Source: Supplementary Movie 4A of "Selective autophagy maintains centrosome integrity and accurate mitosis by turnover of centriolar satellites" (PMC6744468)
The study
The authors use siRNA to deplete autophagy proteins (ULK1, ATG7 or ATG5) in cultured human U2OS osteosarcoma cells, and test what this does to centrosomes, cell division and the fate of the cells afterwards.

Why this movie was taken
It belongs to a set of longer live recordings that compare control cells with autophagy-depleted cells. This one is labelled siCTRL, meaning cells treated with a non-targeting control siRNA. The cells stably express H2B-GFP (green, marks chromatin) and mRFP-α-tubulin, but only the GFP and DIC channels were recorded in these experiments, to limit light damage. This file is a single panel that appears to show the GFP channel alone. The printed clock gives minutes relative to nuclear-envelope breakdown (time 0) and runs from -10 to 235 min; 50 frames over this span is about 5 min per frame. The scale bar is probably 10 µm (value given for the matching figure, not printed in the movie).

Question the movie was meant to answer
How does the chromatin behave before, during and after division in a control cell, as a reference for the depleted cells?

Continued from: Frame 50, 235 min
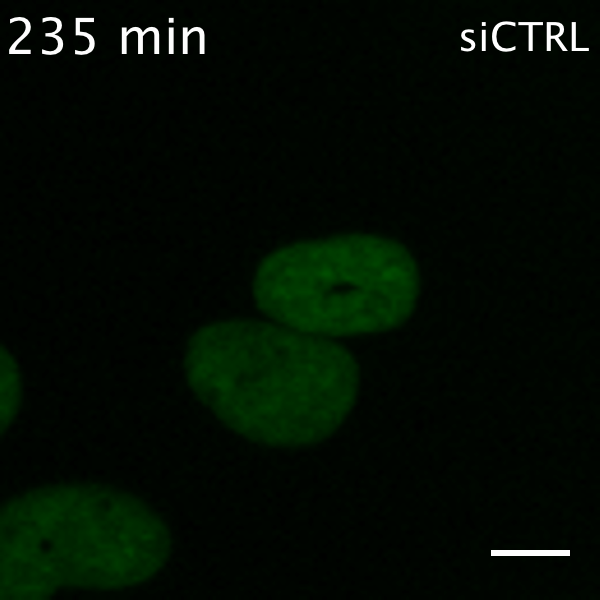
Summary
H2B-GFP follows the chromatin of one control U2OS cell as it is packed, attached to the unseen spindle, divided and repackaged. At –10 min the chromatin filled one indented, probably prophase nucleus. By 5 min the nuclear outline was gone and the chromosomes formed an open ring, probably around a young bipolar spindle. Prometaphase was slow: at 20 min the set was still a tilted horseshoe with one outlying piece, and a ragged mass narrowed into a band between 40 and 55 min. The band stayed ragged for some 30 minutes, probably while the spindle checkpoint delayed anaphase. Sister chromatids separated between 85 and 95 min, and the sets stood about 15 µm apart by 100 min, if the bar is 10 µm. From about 110 min they spread and dimmed as condensation relaxed, with their total signal conserved, forming smooth, mottled, probably early G1 nuclei by 140–160 min. These then slid and turned against each other until 235 min while their area grew slowly, by about a fifth to a quarter.

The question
The movie answers the question clearly for gross chromatin behaviour and partly as a reference. The –10 to 5 min frames show condensation and loss of the nuclear outline; 20–85 min, slow gathering into one plate; 90–100 min, two-way segregation with no visible bridge or lagging chromosome; 110–160 min, decondensation into two nuclei; and 160–235 min, nuclei staying separate with no visible micronucleus. Spindle poles, centrosomes, the envelope and the cell surface are unseen in this channel, and chromatin outside the focal plane could be missed. The paired transmitted-light movie of the same cell (Movie 4B) adds that it rounded up between 5 and 30 min, furrowed from about 95–100 min and became two daughters with a border between them. This is one cell with a long mitosis, so it cannot define normal timing or show any effect of autophagy loss.

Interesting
1. Anaphase came about 85–95 min after breakdown. A siSCR control cell in the same study (Movie 1A) took 45–50 min, and HEK293T cells average about 50 min (PMC9343455). Slow attachment of a late chromosome could explain this, as could light or transfection stress. I am sure this cell was slower, not why. Timing many cells at lower light, with kinetochore and Mad2 markers or a checkpoint (MPS1) inhibitor, would test it.

2. A bowl-like hollow was clear in one daughter at 125 min, and between about 180 and 235 min its sister's thin slit opened into a sharp, pointed gap nearly 5 µm long. In transmitted light the gap differs little from the nucleus around it, unlike the round dark bodies that are probably nucleoli. Chromatin wrapped around the spindle pole may leave a lasting fold or hole, as in doughnut-shaped nuclei, but the sister's gap opened late, so a new fold is also possible. Confidence is moderate that it is no nucleolus, low for its origin. Z-stacks with lamin and fibrillarin markers would distinguish them.

3. The daughter nuclei stayed within about 1 µm, slid past each other by 7–8 µm and rotated the same way by 10–15°. Movie 4B shows a cell border between them, so this is motion between two daughters in contact, not within one binucleate cell. The motion is fairly certain, the cause is not. Actomyosin or dynein inhibition after mitosis could test the drive.

